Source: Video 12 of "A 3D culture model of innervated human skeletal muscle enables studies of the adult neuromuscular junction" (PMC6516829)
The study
The authors grow human muscle progenitors in a gel between two anchors, together with clusters of motor neurons made from human pluripotent stem cells, and test communication between the two cell types. One part models myasthenia gravis, an autoimmune disease, by adding patient antibodies.

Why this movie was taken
It is the healthy-antibody control for that part. The co-culture, filmed at day 14, had been kept from day 11 with IgG from healthy human serum (300 nM) and 2% human serum as a source of complement. The muscle cells (immortalized human line AB1167) carry the calcium reporter GCaMP6 (green, brighter when calcium rises); only muscle carries it. L-glutamate (50 µM), meant to excite the motor neurons, is added first, then acetylcholine (100 µM), which acts directly on muscle receptors. A label names acetylcholine in the last frame. The yellow dotted circle marks the motor neuron cluster. Single-panel epifluorescence; methods give 4X and 12 frames per second. No clock or scale bar is visible in the two frames seen; playback speed is not stated.

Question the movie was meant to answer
Does muscle calcium signal change after each addition, and if so where and how much?

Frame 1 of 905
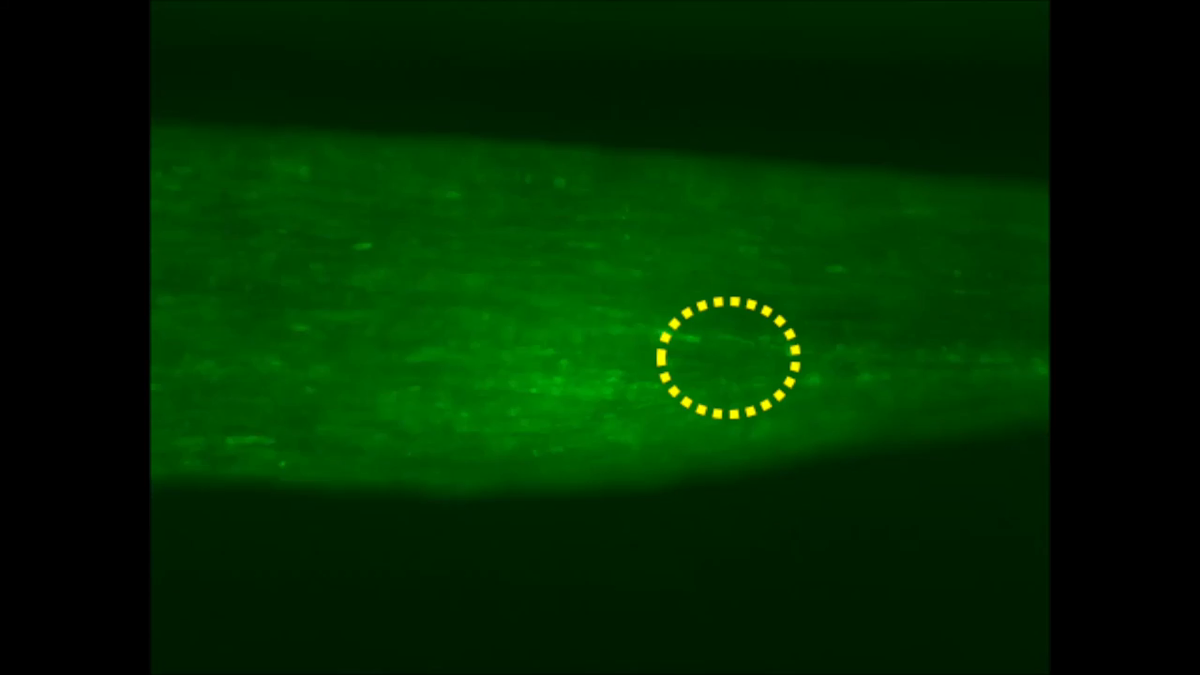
The tissue is a bundle of human muscle fibres at rest, or close to it: GCaMP6 gives a low, fairly even signal in faint streaks running along the bundle, as expected for myotubes aligned by tension between the two anchors. The motor neurons in the circled cluster carry no reporter, so their activity can be read only through the muscle; the dim signal there probably comes from fibres around or beneath them.

Normally, glutamate makes motor neurons fire and release acetylcholine, which opens nicotinic receptors on the fibre. The fibre depolarises and its sarcoplasmic reticulum releases calcium. Glutamate therefore tests the whole chain, while bath acetylcholine skips the neuron and tests receptors across all fibres. Myasthenia antibodies would block or cross-link these receptors and recruit complement to damage the membrane; healthy IgG should do neither, so both responses are expected to survive here.

A few short fibre segments or cells stand out, and the muscle beside the cluster, toward the thicker part of the tissue, is somewhat brighter. That could mean higher resting calcium, but thicker tissue, more reporter or better focus would look the same. One frame cannot exclude spontaneous activity, so this is the baseline for comparison.

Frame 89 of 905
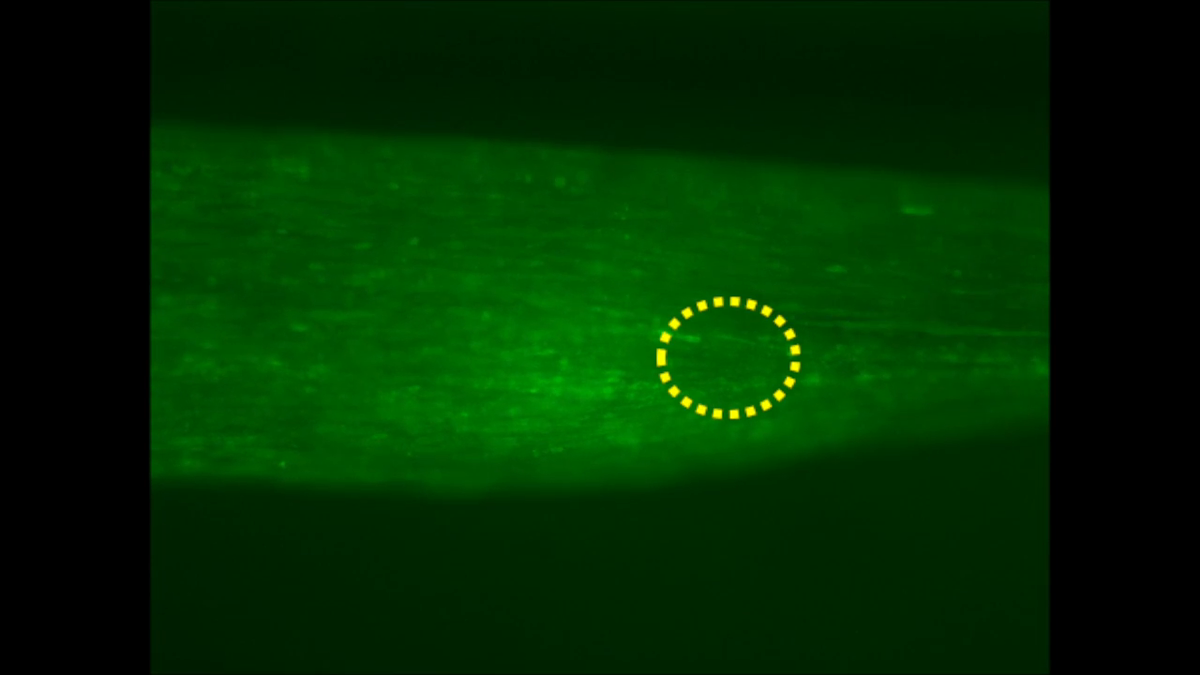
Single muscle cells are firing calcium on their own schedules while the bundle as a whole stays near rest. A short cell near the upper tissue edge, past the cluster, lights up, fades and is bright again now. Another in the thicker part, bright at the start, fades, returns once and is dim again. Repeated on-off GCaMP6 signals in isolated cells fit spontaneous calcium release, so some of the bright segments in the first note were active cells rather than fixed features.

About midway through the interval, a long, thin fibre just beyond the cluster, toward the narrow end, brightens along much of its visible length and stays bright. Calcium has probably risen along the fibre, perhaps after depolarisation. Its neighbours do not follow, and no addition is marked, so motor neuron input and intrinsic activity both remain possible. The cell-free background is also slightly brighter now, so a small overall brightening should not be read as calcium. No coordinated glutamate response is visible yet.

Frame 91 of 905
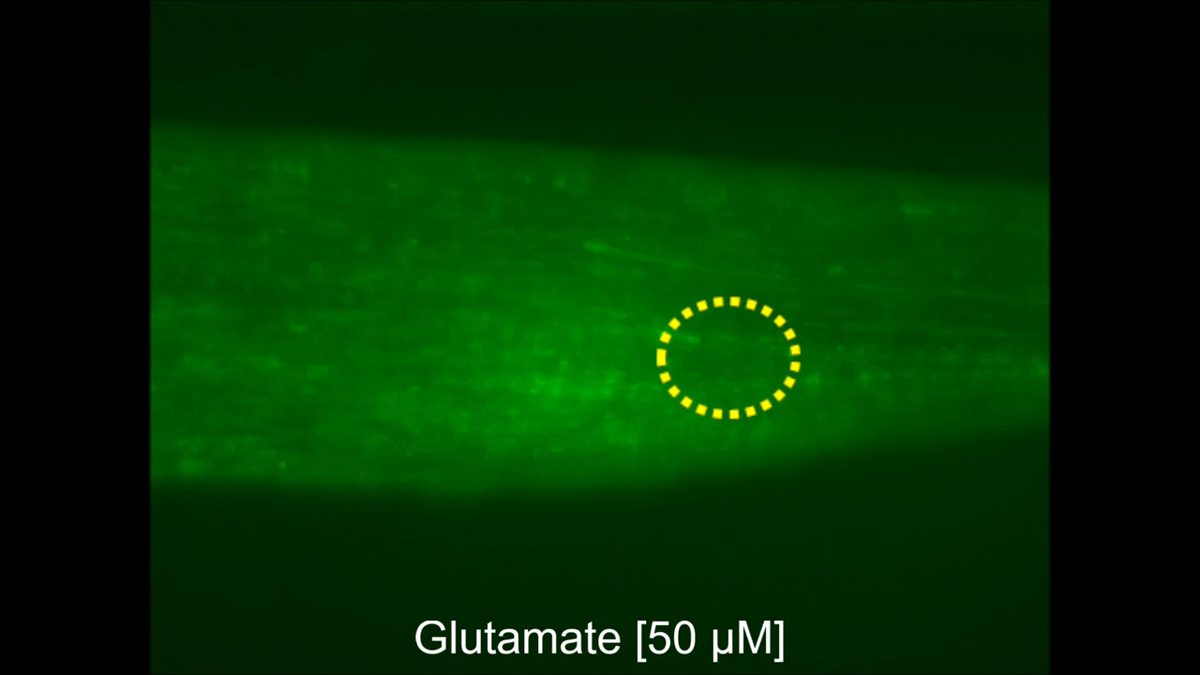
Glutamate is now marked as added, but the muscle has not yet answered as a whole. The bundle stays near its earlier level, with no shared GCaMP6 rise around the cluster. Within two frames, one long, thin fibre running obliquely past the upper side of the cluster, on the side toward the thicker tissue, becomes bright along much of its length. Calcium has probably risen in that fibre, since it stands out even though the tissue has lost sharpness.

It could be the first fibre driven by motor neurons, but single fibres also lit up before the addition, so spontaneous firing remains equally possible. If these frames are continuous, glutamate has had little time to reach the neurons. A cut or disturbance at the addition could explain both the blur and the sudden change.

The fibre beyond the cluster and the short cell near the upper edge look dimmer. Their calcium may be falling, but defocus would also weaken such thin signals.

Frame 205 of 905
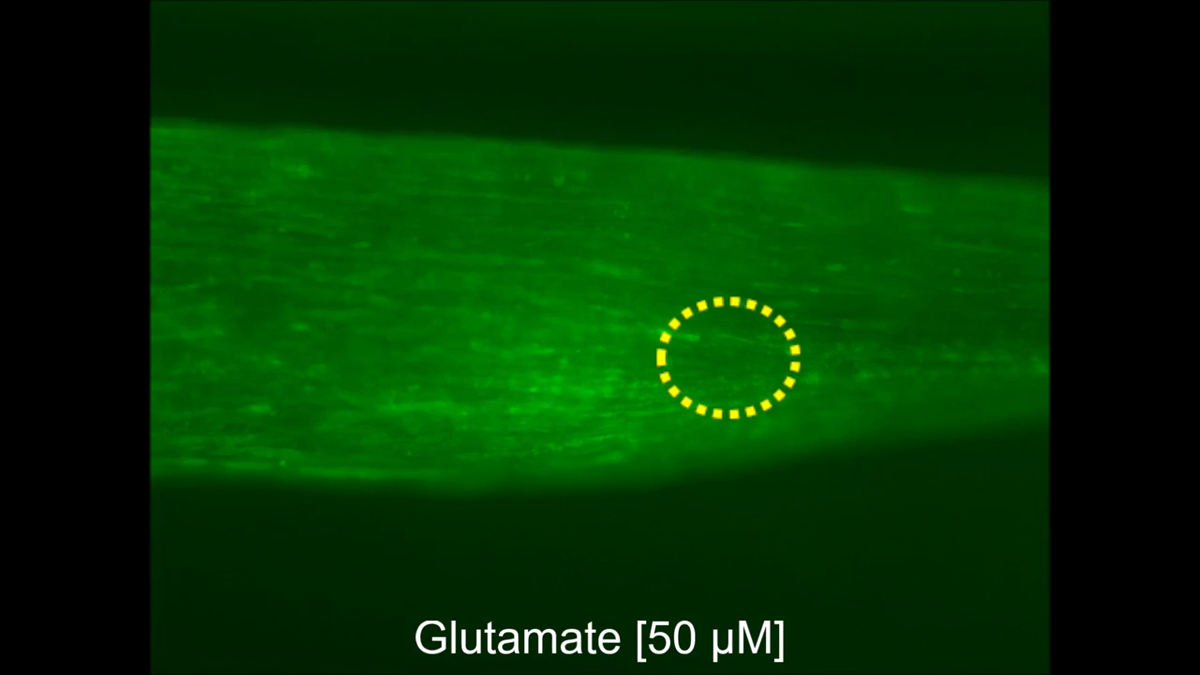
Muscle fibres have begun to fire in groups, and several groups run along much of the visible bundle. The oblique fibre that lit up at the addition soon fades, so its calcium rise was brief. The fibres along the upper edge then brighten over almost the whole visible length, first at about frame 147 and again at about 177, while a cluster of fibres just beneath them in the thick part flares at about 155 and 183. A band of fibres in the lower half, running from the thick part to the muscle beside and just below the circle, flares at about 167 and again at 197. Fibres at the lower edge join in at about 195.

Sharper focus explains some of the clearer streaks, but not fibres that switch on and off. Glutamate-driven motor neurons releasing acetylcholine would give this spread, and the lower band shows that muscle next to the cluster takes part. In this study's muscle-only culture (Video 3) glutamate produced no such flares, and in a similar human co-culture receptor blockers inhibited the glutamate response [PMC12817423], so neural drive is the likelier cause here. Isolated cells did fire before the addition, so some intrinsic activity remains possible.

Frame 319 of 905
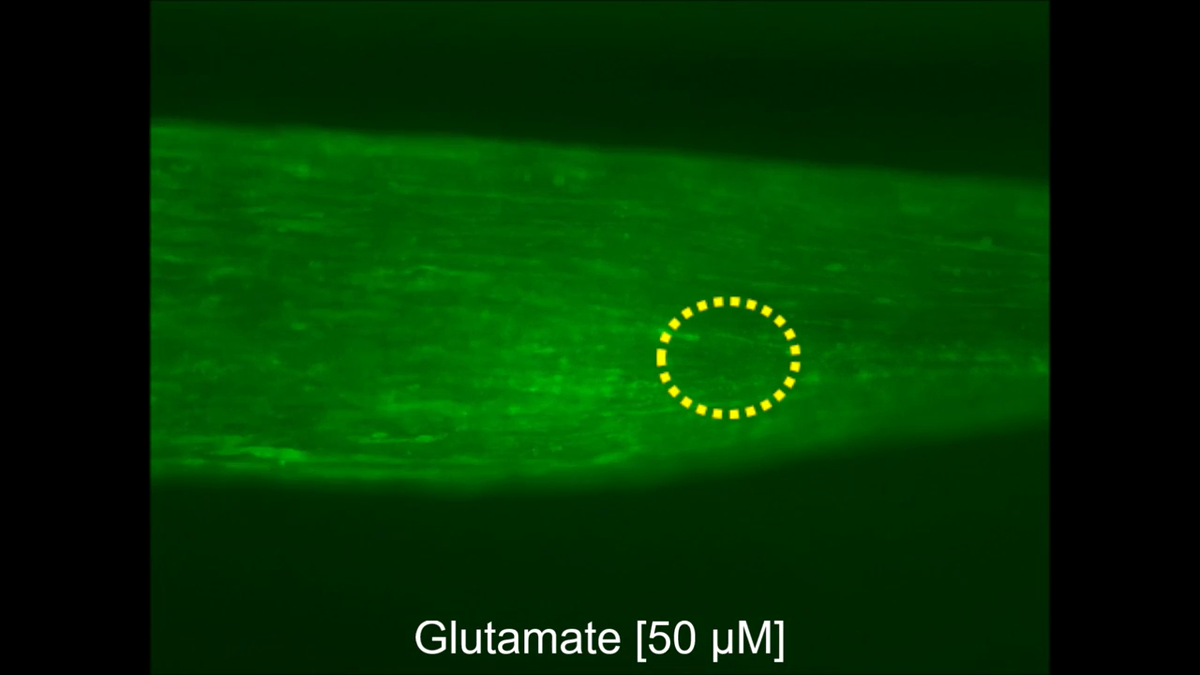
Several sets of fibres are now firing in regular cycles, each set nearly in step along its own length but out of step with the others. The lower-edge fibres, including a curved one that runs toward the cluster, flare about every 30 frames (225, 255, 283, 315) and are fading from the last flare now. The upper-edge fibres flare about every 40 frames (211, 251, 291). The band in the lower half that passes beside and below the cluster also flares about every 40 frames (233, 273, 311), so the muscle next to the circle is active, although by a smaller fraction because it starts brighter. Other groups in the thick part fire less often, and the short cell past the cluster still blinks.

These fibres must clear calcium, probably back into the sarcoplasmic reticulum, and release it again each cycle. Fibres that brighten together over a long distance suggest a shared trigger. A motor axon branching onto several fibres would do this, but so would electrical coupling between immature myotubes or one fibre seen along its length, and no axons are visible. Before glutamate only isolated cells and one long fibre fired, so the rhythmic groups began after the addition, which favours glutamate-driven transmission without proving it.

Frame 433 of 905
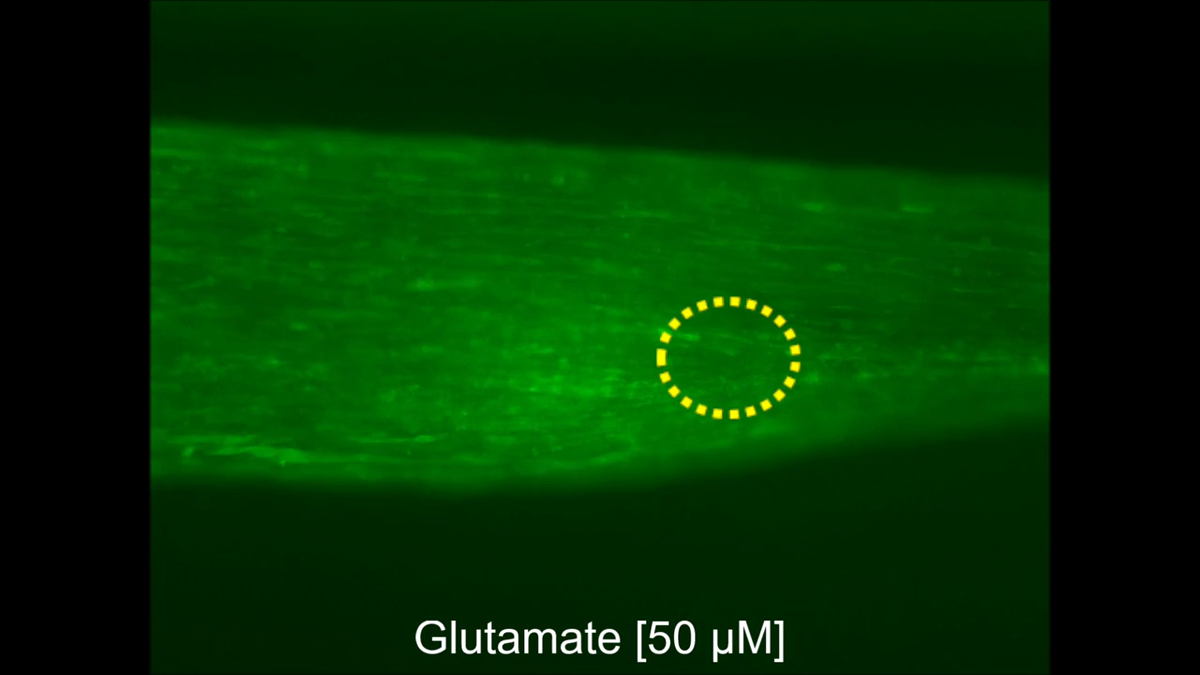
The same sets of fibres keep cycling calcium, so activity under glutamate is sustained but still not shared by the whole bundle. The lower-edge set flares at about 345, 375 and 405, goes quiet, and is rising abruptly once more now. The upper-edge set flares at about 327, 363 and 405, and the upper group in the thick part once more at about 353. The band beside and below the cluster flares at about 353 and 399, a little more slowly than before, so the muscle next to the cluster is still taking part. A long fibre beyond the cluster also fires at about 333 and 369.

These mismatched rhythms argue against one synchronous command from the cluster. Separate motor neurons, each driving a few fibres, could produce them, but so could independent pacing within each set. The repeated recovery shows that these fibres remain excitable and can clear and release calcium after healthy IgG and complement. If the drive is neural, it would also mean that receptors at their junctions still work; this recording alone cannot show that, because the fibres were not tested with a receptor blocker.

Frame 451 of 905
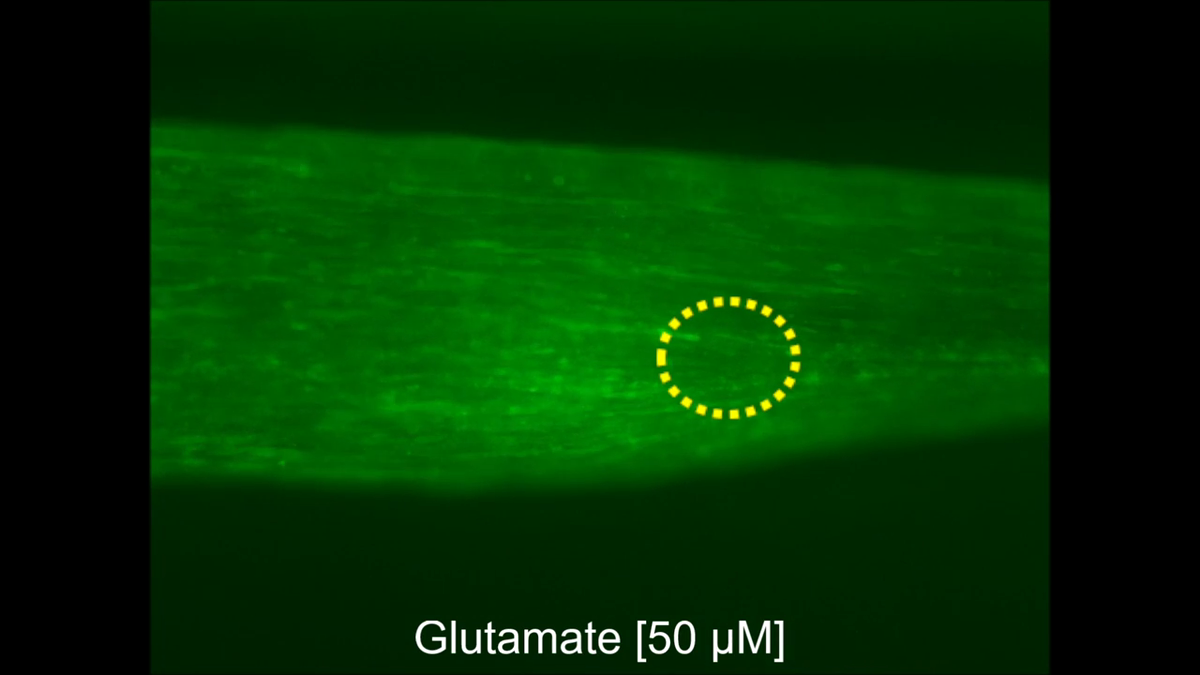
The three main sets of fibres all fire within this short interval. The lower-edge set and the curved fibre running toward the cluster are bright first and then fade. As they fall, at about frame 443, the band in the lower half flares abruptly from the thick part to the muscle beside the cluster, and the upper-edge fibres brighten in the same moment, mainly toward the narrow end. A thinner fibre in the upper half adds a weaker, brief rise.

The band jumps within a single recorded image and then dims over several, which fits rapid sarcoplasmic reticulum release followed by pumping back, although GCaMP6's own slow calcium unbinding also lengthens the decline. The band and the upper edge coincide here, but their rhythms drift against each other over the longer sequence, so this is probably chance rather than one command; the sets are too far apart for an obvious wave from cell to cell. The muscle beside the cluster takes part in the band's flare, yet the response is not centred there.

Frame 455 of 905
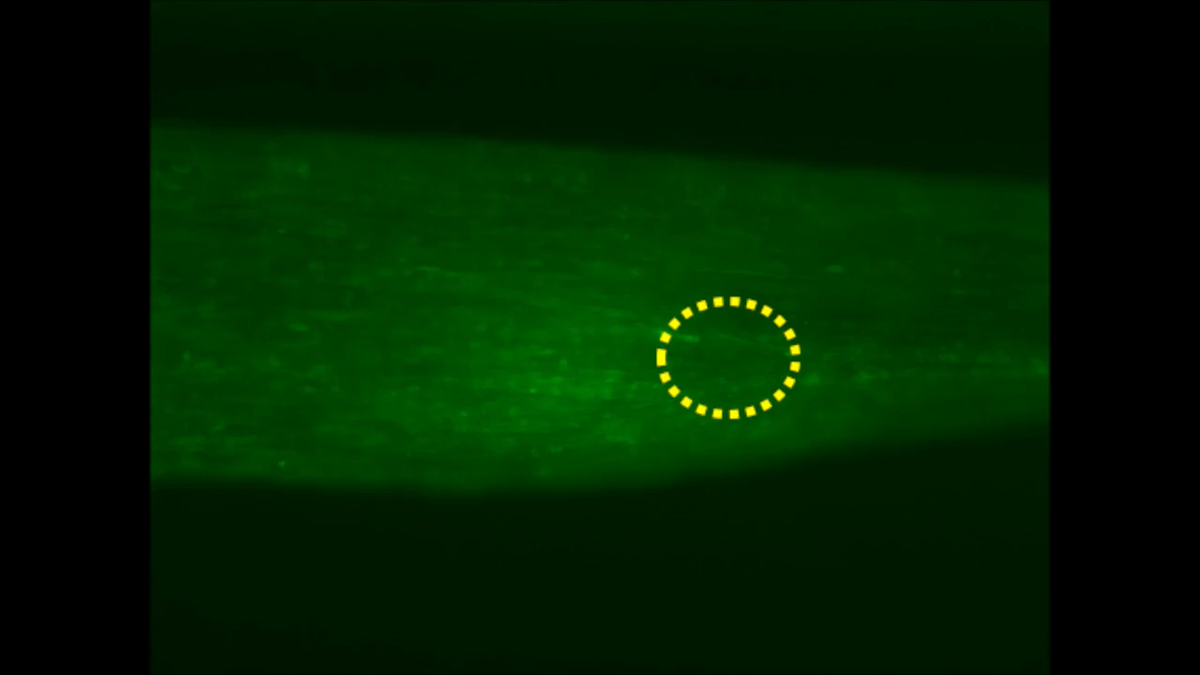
The muscle is quiet or nearly so, with no fibre flaring, but this is probably a new recording rather than a sudden relaxation. The glutamate label is gone, and the cell-free background has darkened by about a third along with the tissue, so a change in exposure, illumination or editing must explain most of the drop; calcium cannot be read from it. The tissue itself is the same, since the short bright segment at the cluster's margin and the brighter muscle beside it keep their places, and it lies where it lay before glutamate.

The fibres of the upper edge, the lower edge and the band beside the cluster are no longer bright. Focus is as sharp as before, so blur does not hide them, and they have probably pumped calcium back into the sarcoplasmic reticulum, although one image could also fall between two flares. This is probably the pre-acetylcholine baseline. Whether glutamate was washed out is not shown, so the next response should be compared with this level, not with the brighter glutamate sequence.

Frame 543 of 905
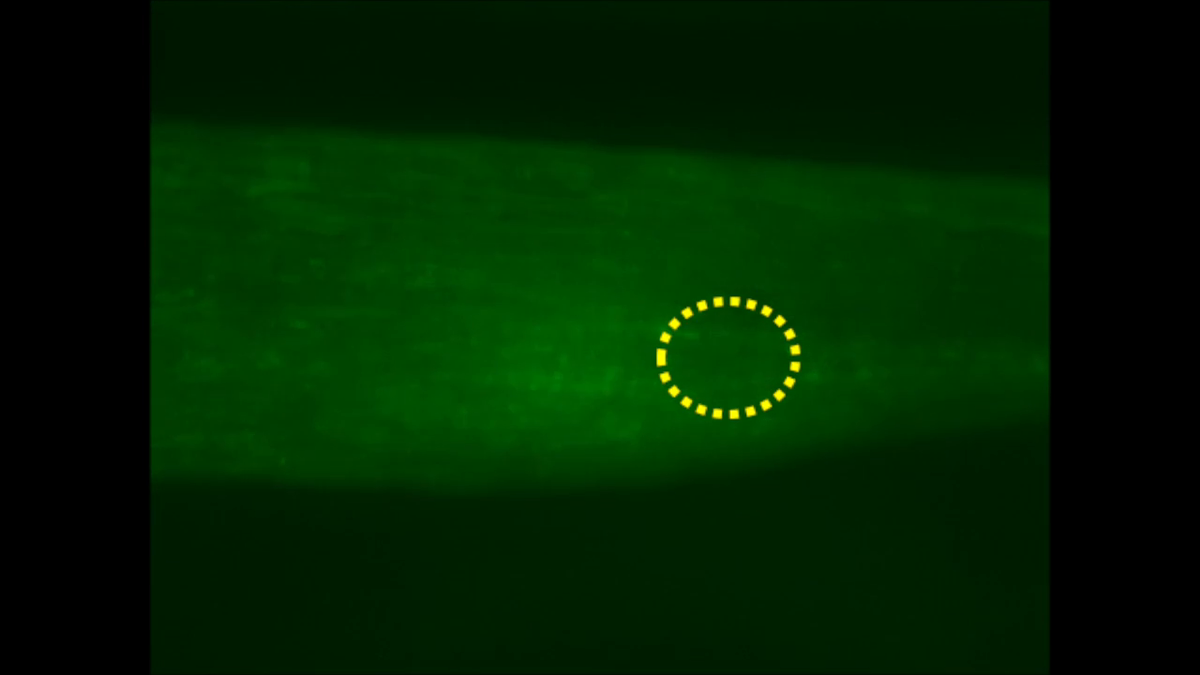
The muscle stays close to rest for most of this interval, with only isolated cells releasing calcium, so this works as a baseline before acetylcholine. The short cell near the upper edge past the cluster flashes, goes dark and flashes again, as it did before glutamate, which makes an intrinsic rhythm more likely than neural drive for that cell. The groups of fibres that cycled strongly under glutamate show no comparable flares. That contrast would fit a glutamate effect, but the recordings differ in brightness and the time between them is unknown.

In the current frame the tissue abruptly loses sharpness and the cell-free background brightens slightly. Liquid being added, or a focus shift, would explain this; no label marks acetylcholine yet. A broad streak along the upper edge toward the narrow end and a patch in the upper thick part now stand out despite the blur. Calcium may be starting to rise in those fibres, but a bundle-wide response, which would show open nicotinic receptors across the muscle, is not yet visible.

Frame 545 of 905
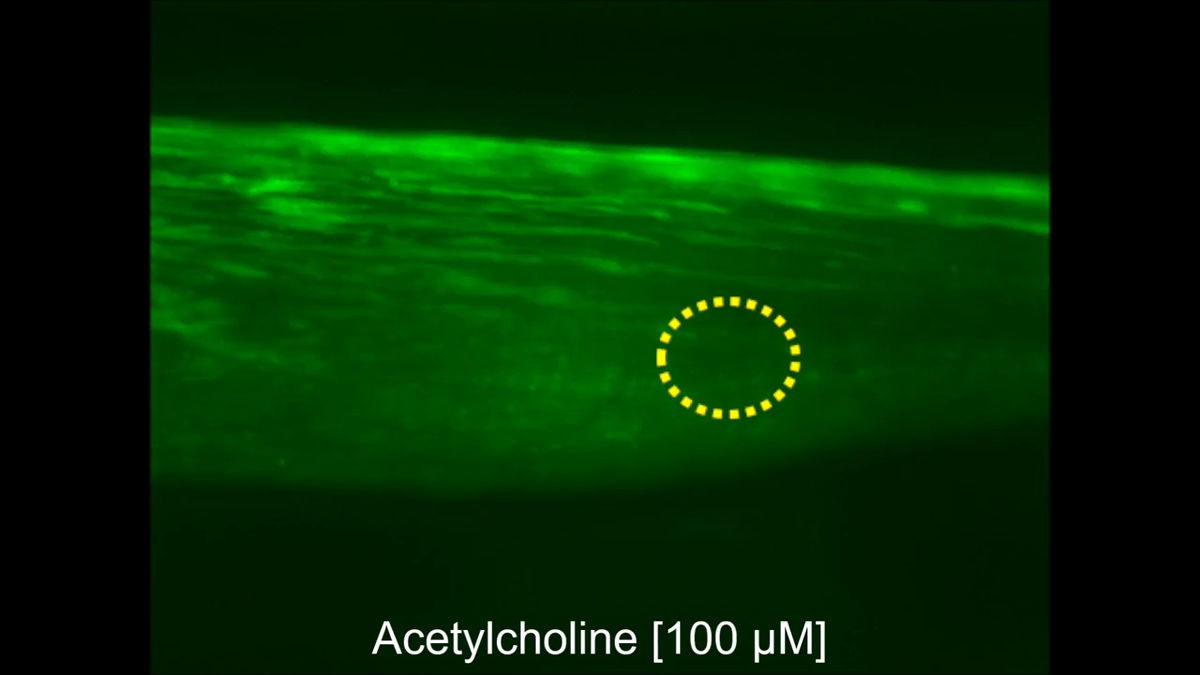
Muscle fibres across the upper half of the bundle now raise calcium together, the first response in this movie that joins separate groups of fibres. From one image to the next, as acetylcholine is labelled, GCaMP6 brightens strongly in a band along the whole visible upper edge, in many parallel fibres beneath it and in a patch at the far thick end. The background outside the tissue does not brighten to match, so this is not an exposure change, and sharper focus alone would not make the edge so bright. Acetylcholine is probably opening nicotinic receptors, depolarising the fibres and releasing calcium from the sarcoplasmic reticulum. These fibres, some of which had flared under glutamate, therefore kept working receptors after healthy IgG and complement.

The lower half and the muscle around the cluster stay near baseline. Acetylcholine probably reaches the upper side first and has yet to get across, though less responsive fibres there are possible. This pattern, unrelated to the cluster, fits direct action on muscle. The faint upper-edge streak in the last note was probably the start of this response.

